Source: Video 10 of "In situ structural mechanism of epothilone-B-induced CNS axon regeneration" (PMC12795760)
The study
The authors culture thalamus neurons from embryonic day 15.5 mice, cut axons in some experiments, and use light and electron microscopy to study the response with and without epothilone B, a microtubule-stabilizing drug.

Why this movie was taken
It is part of the work on bright tubulin-dye spots (puncta) in axons and on motor proteins. Living neurons carry lentivirus-delivered kinesin-1 heavy chains tagged with mCherry (magenta) and are stained with Tubulin Tracker (cyan), a dye that labels tubulin assemblies, including microtubules. Three columns: KIF5A (left), KIF5B (middle), KIF5C (right); two fields of view each, in two rows. White arrowheads mark places chosen by the authors. Images were taken every 5 s; the printed clock runs from 0 to 45 s. Scale bar 5 µm. Whether these cells had epothilone B or cut axons is not stated for this movie.

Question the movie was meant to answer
How do the positions of the KIF5 signals and the tubulin-dye puncta compare over time?

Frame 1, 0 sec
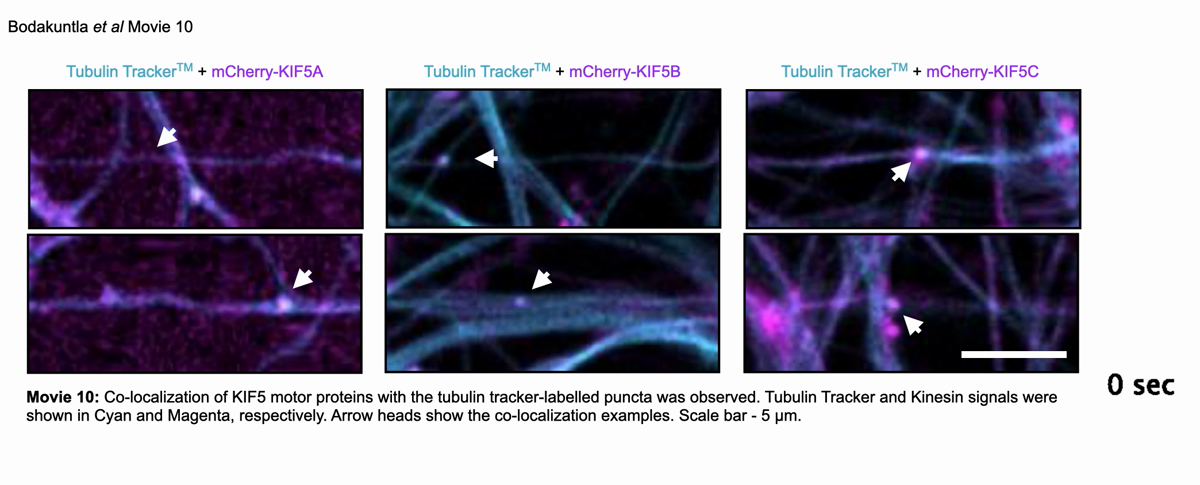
Thalamic neurons extend thin axons, some running alone and others bundled. Each axon is filled with microtubules, which are usually oriented plus-end outward and serve as tracks for transport. Kinesin-1 is a dimer of KIF5 heavy chains, often with light chains, that steps toward plus ends using ATP, typically at around 0.5–1 µm/s when engaged. It hauls vesicles and mitochondria, and in other work has been tied to slow transport of tubulin and to microtubule sliding. The movie asks whether KIF5A, B or C sits on the tubulin-dye puncta, and whether motor and punctum stay together over time.

At the start, the dye outlines continuous shafts, as expected from microtubule arrays, with a few compact spots on them. KIF5A lies along the shafts and overlaps strong dye signal in a bright spot beside a neurite junction; the marked stretch of thin axon in the other KIF5A field has no clear punctum yet. KIF5B overlaps small, faint spots on axons, whereas KIF5C forms stronger foci, some with little evident dye. These foci could be motor-tubulin assemblies, motor-laden cargo, or local swellings and crossings where both signals pile up. Overlap at this resolution shows proximity, not binding, and one frame cannot show which spots move.

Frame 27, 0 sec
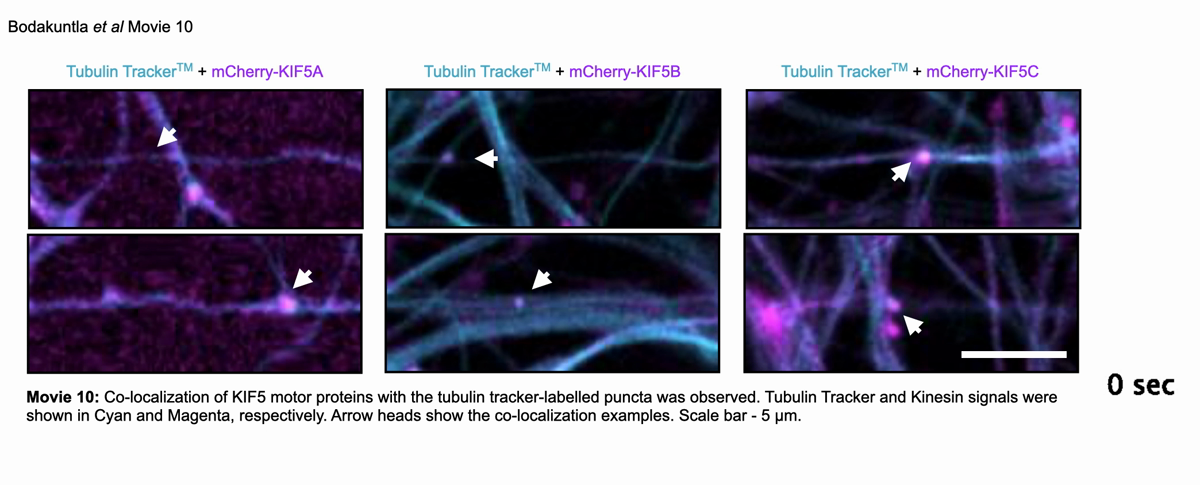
The motor-tubulin foci stay essentially where they were, so none is being carried along in a sustained kinesin run. The axons have been re-imaged one 5 s step later; the clock turns to 5 s with this exposure. Over that time a steadily walking kinesin-1 would cover roughly 2.5–5 µm, yet the marked KIF5B and KIF5C spots, and the bright KIF5A spot beside the neurite junction, shift by only about 0.25 µm or less, which small movements of the axons could explain. The foci are probably paused or anchored cargo, or accumulations at swellings and crossings.

The main change is in composition: the bright KIF5A spots in both fields now show more motor signal and somewhat less tubulin dye. Motors may be arriving or rearranging within them, but a slight focus change or sequential imaging of the two labels could do the same. The marked thin KIF5A axon still lacks a clear punctum.

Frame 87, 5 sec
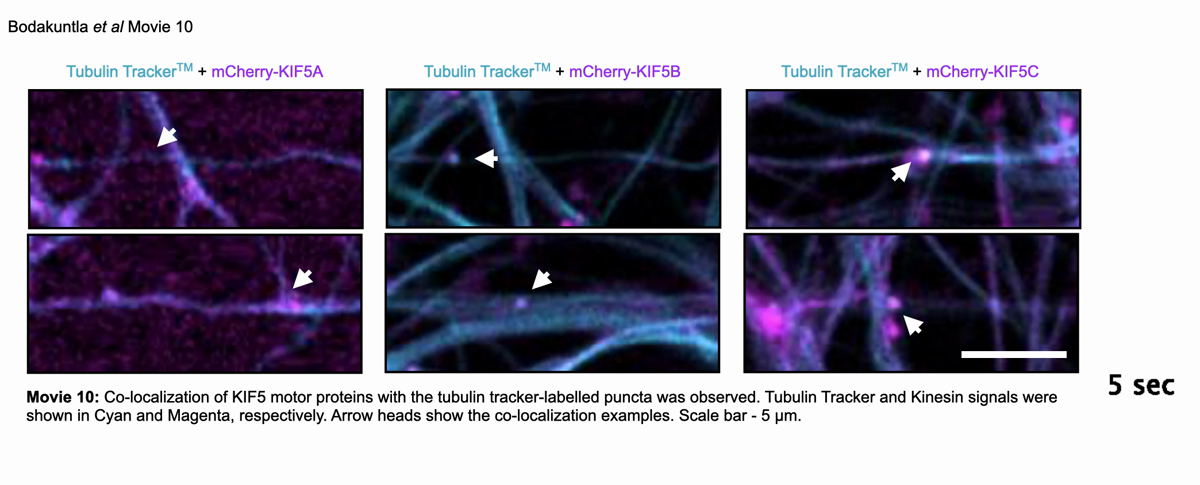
The KIF5A accumulations loosen while their tubulin dye nearly vanishes. At the marked site the dye punctum drops to about the level of the axon shaft, yet a KIF5A spot remains, about 0.4 µm along the axon and dimmer than before. At the neurite junction in the other field the compact spot breaks up, again losing more of its dye contrast than of its motor. Motor and tubulin signal therefore do not rise and fall together. The tubulin assembly may have come apart or moved off, leaving some motors behind. The spots could also have slipped slightly out of focus, since both dim together, but the axon shafts around them are no weaker or more blurred.

On the marked thin KIF5A axon, a motor spot now appears at the edge of view, almost 6 µm from the arrowhead, with a dye punctum about 1.3 µm nearer the arrowhead. It may have just been carried in, but its direction is not yet known.

The marked KIF5B and KIF5C foci persist with their dye signal, shifting at most about 0.3 µm, so they still look paused or held.

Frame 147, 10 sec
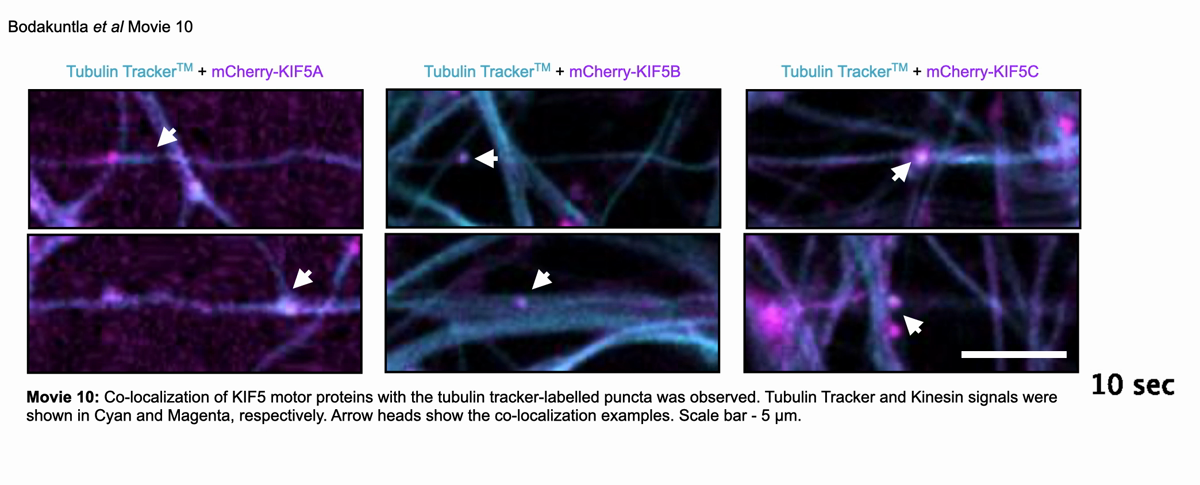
A KIF5A-rich punctum now travels along the marked thin axon at a pace that fits kinesin-1. The motor spot that appeared at the edge of view has advanced about 3.5 µm toward the arrowhead, roughly 0.7 µm/s, reaching the first neurite that crosses this axon, and a stretch of tubulin dye has moved with it. This supports joint transport, but not binding or KIF5A as the driver; dynein could also move such cargo, and the axon's polarity is unknown. The dye leads the motor signal by about 1.2 µm, perhaps because the cargo moved between sequential exposures of the two labels, or because the tubulin assembly is elongated.

A second KIF5A spot appears at the edge of the other field, on the neurite that crosses the main axon, and it too has dye about 1.3 µm from it on the side facing the axon. At the marked site and the neurite junction, compact spots carry strong dye again. That fits recurrent accumulation at fixed places, although a focus change could add to it.

One KIF5B punctum creeps about 0.4 µm with its dye while neighbouring axons hold still. The other KIF5B and KIF5C foci remain in place.

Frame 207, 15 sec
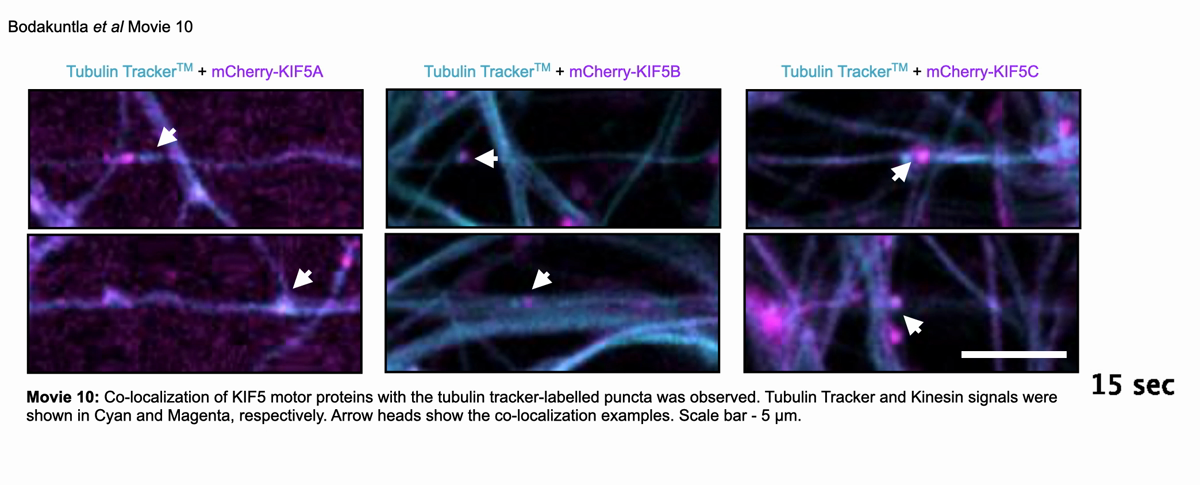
The KIF5A-rich punctum on the marked thin axon slows sharply but keeps its heading. It advances only about 0.8 µm, averaging near 0.15 µm/s, just past the first crossing neurite, so it probably paused for part of the interval. The tubulin dye still leads, now by about 0.7 µm rather than more than 1 µm. A lead that shrinks as the cargo slows leaves both sequential exposure and an elongated assembly open. A fainter KIF5A patch lies about 1 µm behind.

In the other KIF5A field, the motor spot on the crossing neurite moves about 0.8 µm toward the main axon, again with dye some 0.7 µm ahead, while the marked site stays put with less motor signal.

Two settled pairs now come apart. In the upper KIF5C focus most of the dye lies about 0.85 µm back along the axon while the motor stays. On the thick bundle, KIF5B and dye lie about 0.7 µm apart. Overlap can thus loosen within seconds, either because tubulin moves first or because cargo set off between the two exposures.

The motor-rich KIF5C focus beside the lower marked one edges about 0.25 µm away, and a KIF5B-rich spot with little dye appears at the far end of the upper axon.

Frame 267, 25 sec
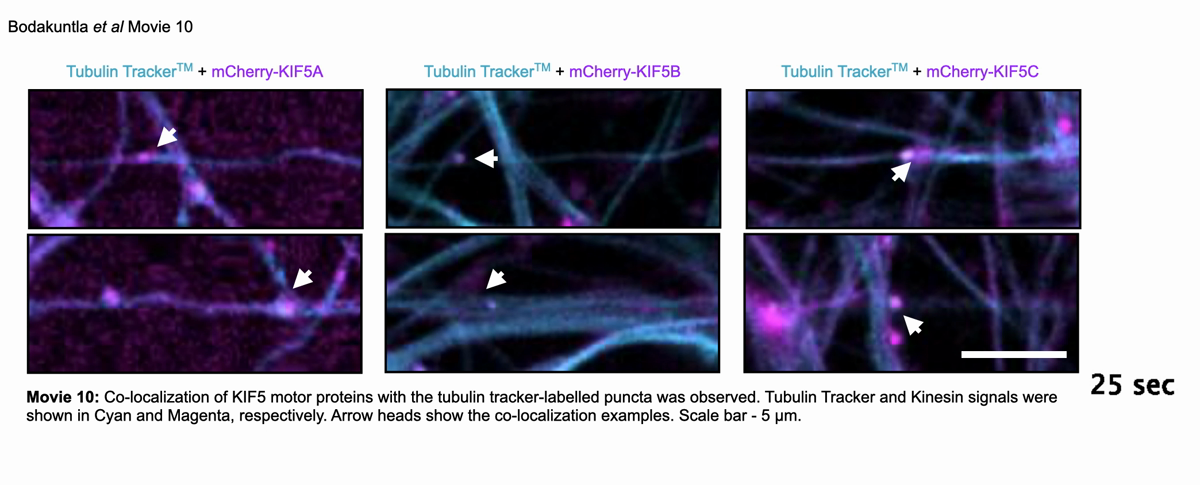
KIF5B and tubulin dye travel together along the thick bundle, so this focus is mobile rather than stalled. In one 5 s step the motor signal moves about 1.7 µm and the dye about 1.1 µm, ending as one overlapping spot, and the authors' arrowhead follows it. That is roughly 0.2–0.35 µm/s on average. Their earlier separation, with dye ahead in the direction of travel, therefore need not mean they came apart: sequential exposure or an elongated cargo could explain it.

The upper KIF5C focus does much the same. Its compact motor signal has moved about 0.75 µm to where the dye already lay, and the two overlap again, while a broader, mainly motor patch stays behind. KIF5C and tubulin thus probably shift together, next to a separate pool of motor. The lower marked focus stays put.

The KIF5A spot on the thin axon advances another 0.7 µm or so, still slowly. In the other KIF5A field, the spot on the crossing neurite moves about 0.7 µm toward the main axon. The marked site regains motor signal while new motor and dye spots, about 1.5 µm apart, appear on the neurite joining it, so delivery is possible.

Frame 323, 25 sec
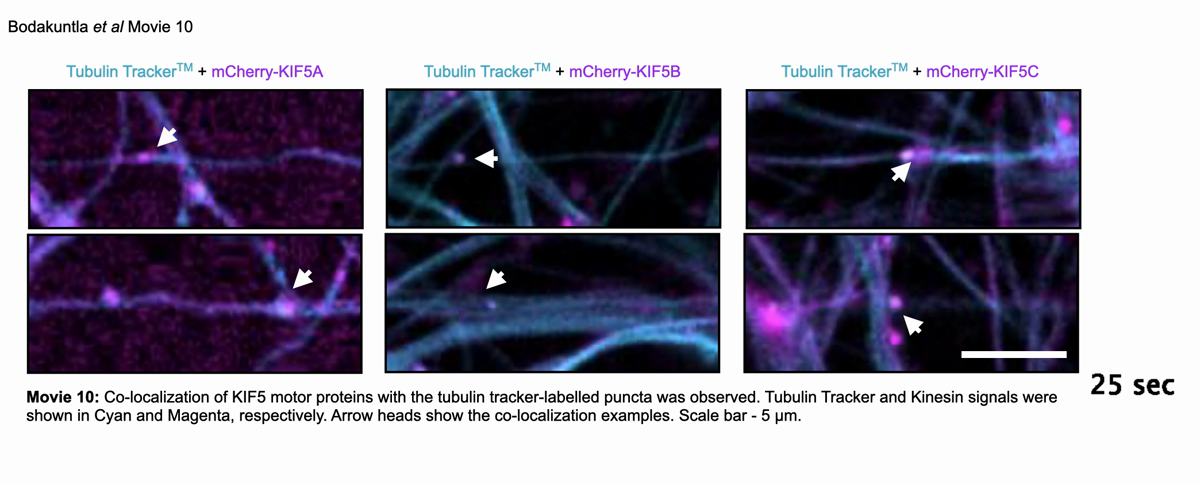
The motors and tubulin-dye puncta show no detectable change: every KIF5A, KIF5B and KIF5C focus keeps its position, shape and balance of motor to dye, and the clock stays at 25 s. This is almost certainly the same exposure still on display, so the stillness is not evidence that the moving KIF5A or KIF5B puncta have paused, nor that the others are anchored.

The held view does clarify the upper KIF5C focus. Its compact part, which has just shifted, overlaps strong dye signal, while the adjoining part is mainly motor with less dye, so KIF5C and tubulin are not distributed evenly across it. The mainly motor part could be a second cargo, motors left behind by the compact one, or motor in a crossing neurite. Whether the two parts move apart or together in the next exposure should help separate these.

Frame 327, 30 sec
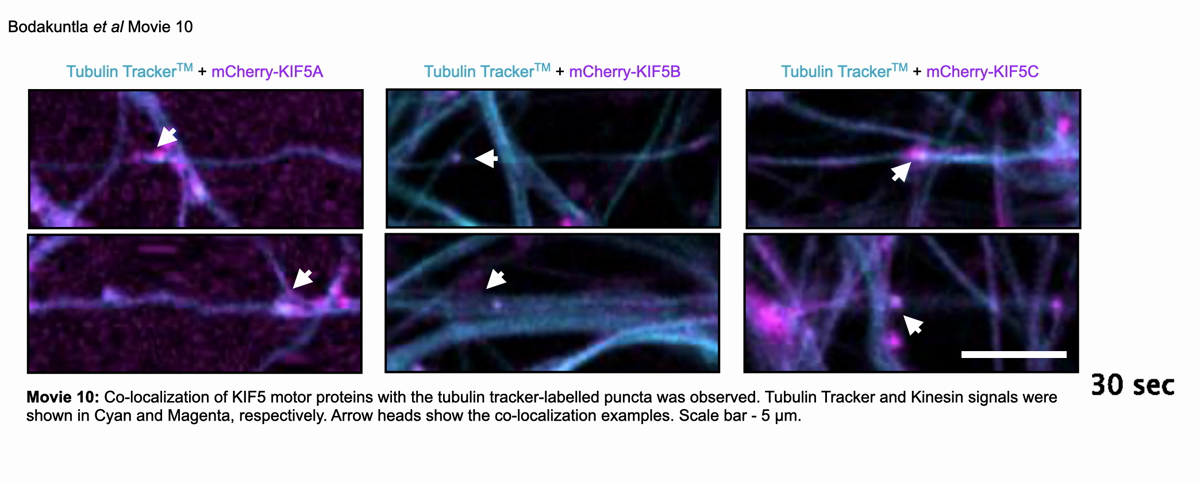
KIF5A-rich puncta converge on neurite crossings. On the thin axon, the motor spot advances another 0.8 µm or so to the arrowhead, keeping its heading and slow pace. Its dye signal can no longer be separated cleanly from the thicker crossing neurite ahead, where KIF5A also brightens. The fainter KIF5A patch still lies about 1 µm behind, so it probably follows the spot.

In the other field, KIF5A on the crossing neurite moves about 0.8 µm to the main axon, with dye now overlapping it, and a second bright motor spot with little dye lies on the axon. The spots on the neurite joining the marked site disappear as motor signal there extends along the axon. Delivery fits, but new arrivals or a focus change could also explain this.

On the thick bundle, KIF5B and dye slip back together by about 0.25 µm. The compact dye-bearing KIF5C spot also reverses, returning about 0.7 µm to merge with the motor-rich patch. Reversals are usual for cargo carrying both kinesin and dynein (PMC10662051), but neither motor is identified here.

In the lower KIF5C field a bright, dye-poor motor spot appears on a distant neurite, while the marked focus stays put. On the upper KIF5B axon, the incoming motor spot moves about 0.9 µm inward with some dye.

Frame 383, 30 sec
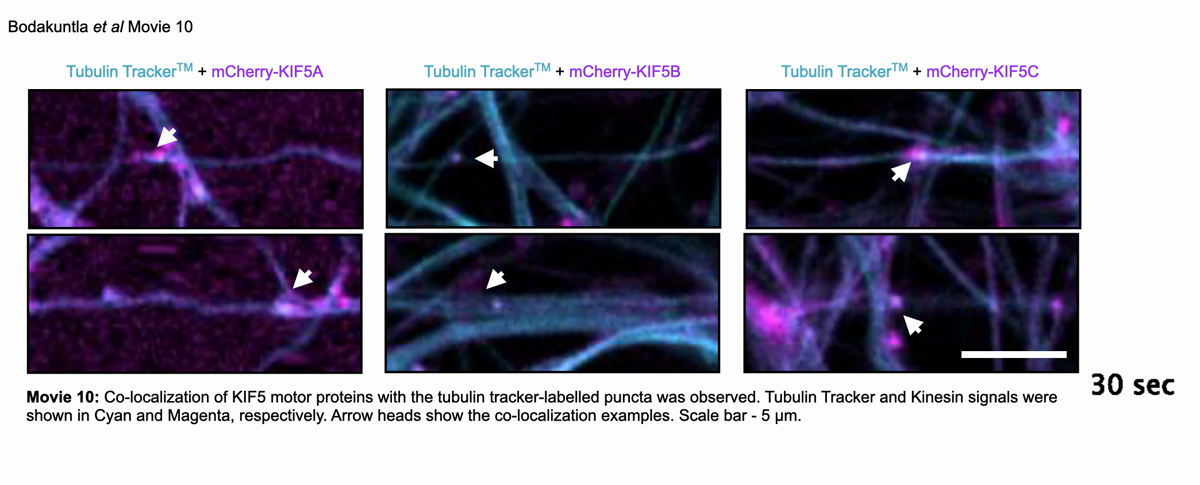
The motors and tubulin-dye puncta show no change: every KIF5A, KIF5B and KIF5C focus keeps its position, shape and motor-to-dye balance, and the clock stays at 30 s. The same exposure is almost certainly still on display, so this says nothing about whether the KIF5A puncta have stopped at the crossings or the KIF5B punctum has paused.

The held view does refine the last note on the thin KIF5A axon. A dye-rich stretch about 1 µm long can be made out alongside the motor spot, just short of the crossing neurite, so at least some tubulin signal now overlaps the motor instead of lying wholly ahead of it. That fits an elongated assembly whose parts have drawn closer together, but dye from the axon's own microtubules or the crossing neurite could contribute. If the stretch passes the crossing with the motor in the next exposure, shared transport becomes more likely.

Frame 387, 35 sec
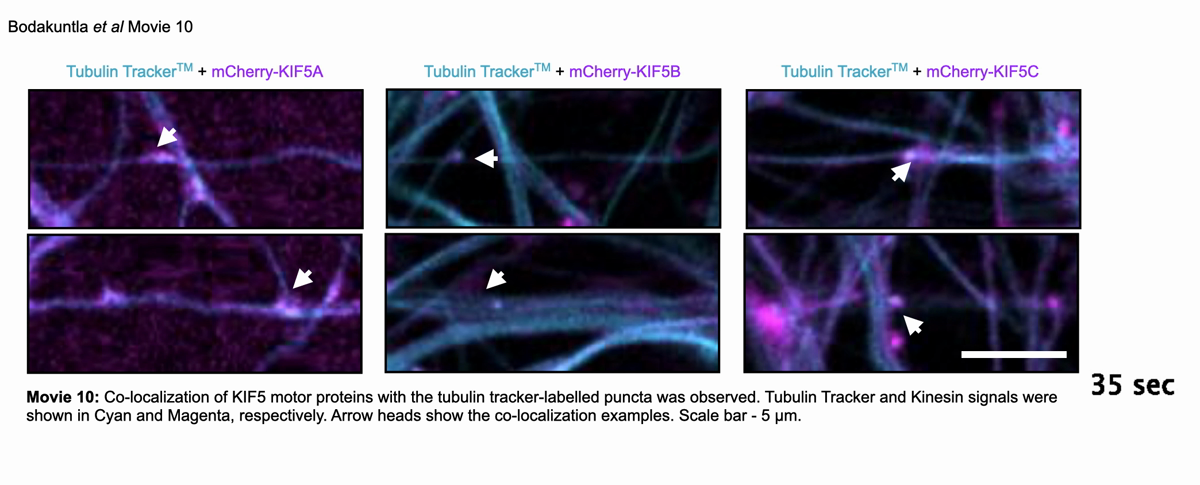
The KIF5A cargo on the thin axon stalls beside the crossing neurite, so the test of whether dye and motor would pass it together remains open. Its motor and dye signals now overlap more closely in one elongated body at the arrowhead. The trailing KIF5A patch has moved up by about 0.3 µm and joins its rear, as if following cargo were catching up. Synaptic vesicle precursors in worm axons often pause at microtubule ends (PMC7873188); that, crowding or opposing motors could cause such a stall, but none can be identified here.

In the other KIF5A field, the motor-rich spot on the main axon disappears, but the one on the crossing neurite stays within 0.2 µm with its dye, so this second cargo has also halted at a crossing. At the marked site KIF5A splits into two parts about 0.5 µm apart with little overall loss, while dye stays; lasting delivery cannot be judged.

The compact KIF5C part travels back about 0.6 µm with its dye and again leaves a mainly motor patch behind. This back-and-forth in both labels argues for a mobile tubulin-KIF5C punctum beside a fixed motor pool, though two sites alternating in brightness are not excluded. The lower KIF5C focus and both marked KIF5B puncta hold position with their dye.

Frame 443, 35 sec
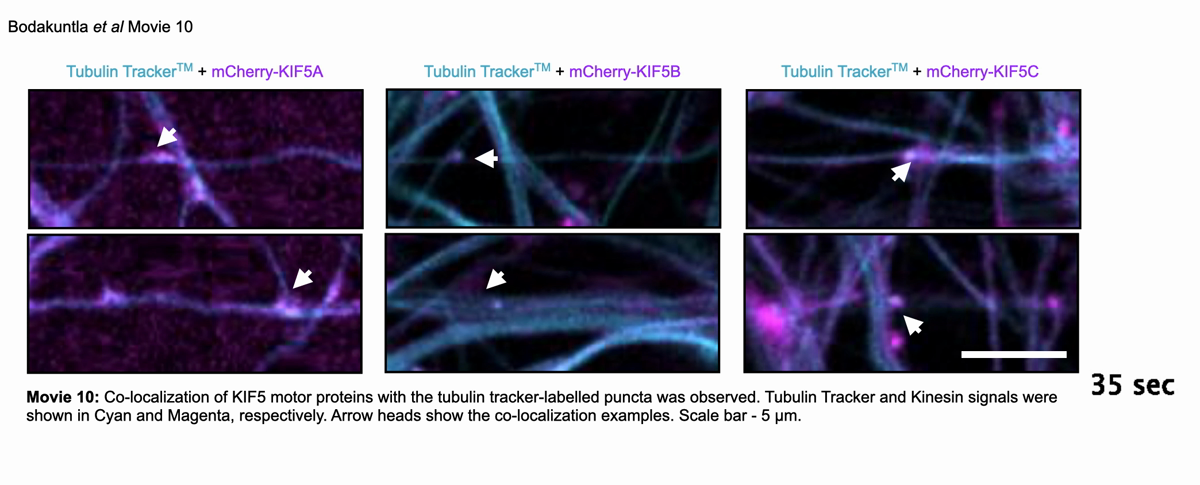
The motors and tubulin-dye puncta show no detectable change, and the clock stays at 35 s. The same exposure is almost certainly still on display, so this adds no evidence that the KIF5A cargo is stalled at the crossing neurite.

The held view shows the two parts of the upper KIF5C focus clearly: a compact part where motor and dye overlap, and an adjoining part that is mainly motor. The motor-rich part lies where another neurite meets or crosses the axon, so some of that KIF5C may belong to the other neurite. That would explain why it stays behind when the compact part shifts.

In the lower field, the marked KIF5C focus beside the bundle carries dye, whereas a brighter motor focus about 2 µm away along the bundle has little. KIF5C therefore accumulates with or without a tubulin punctum, and the overlap is unlikely to be just motor fluorescence leaking into the dye channel.

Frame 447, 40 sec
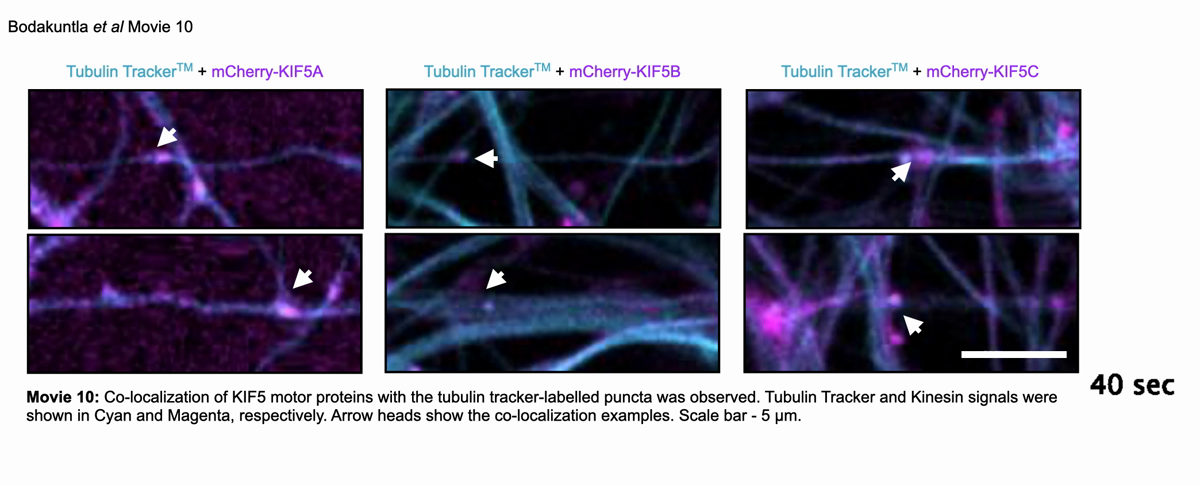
The KIF5A cargo on the thin axon remains held beside the crossing neurite, so the passing test is still unresolved. Its elongated body has condensed into a compact motor-rich spot at the leading side, with only a weak tail and no measurable net advance. The trailing motor may have merged with it or dimmed.

KIF5A also condenses and brightens at the neurite junction and at the marked site in the other field, both of which kept their dye. These look like recurrent accumulation sites, where motors may exchange or focus may vary. The second cargo stays at its crossing with motor and dye overlapping.

KIF5B and dye advance about 0.4 µm along the thick bundle, more than recovering the earlier slip back, while the upper KIF5B punctum shifts only about 0.2 µm. The compact part of the upper KIF5C focus edges another 0.25 µm or so away from the motor-rich patch, motor and dye together, though its motor signal weakens. The lower marked KIF5C focus stays put, and the dye-poor KIF5C spot on the distant neurite fades, so such motor accumulations can come and go within about 10 s.

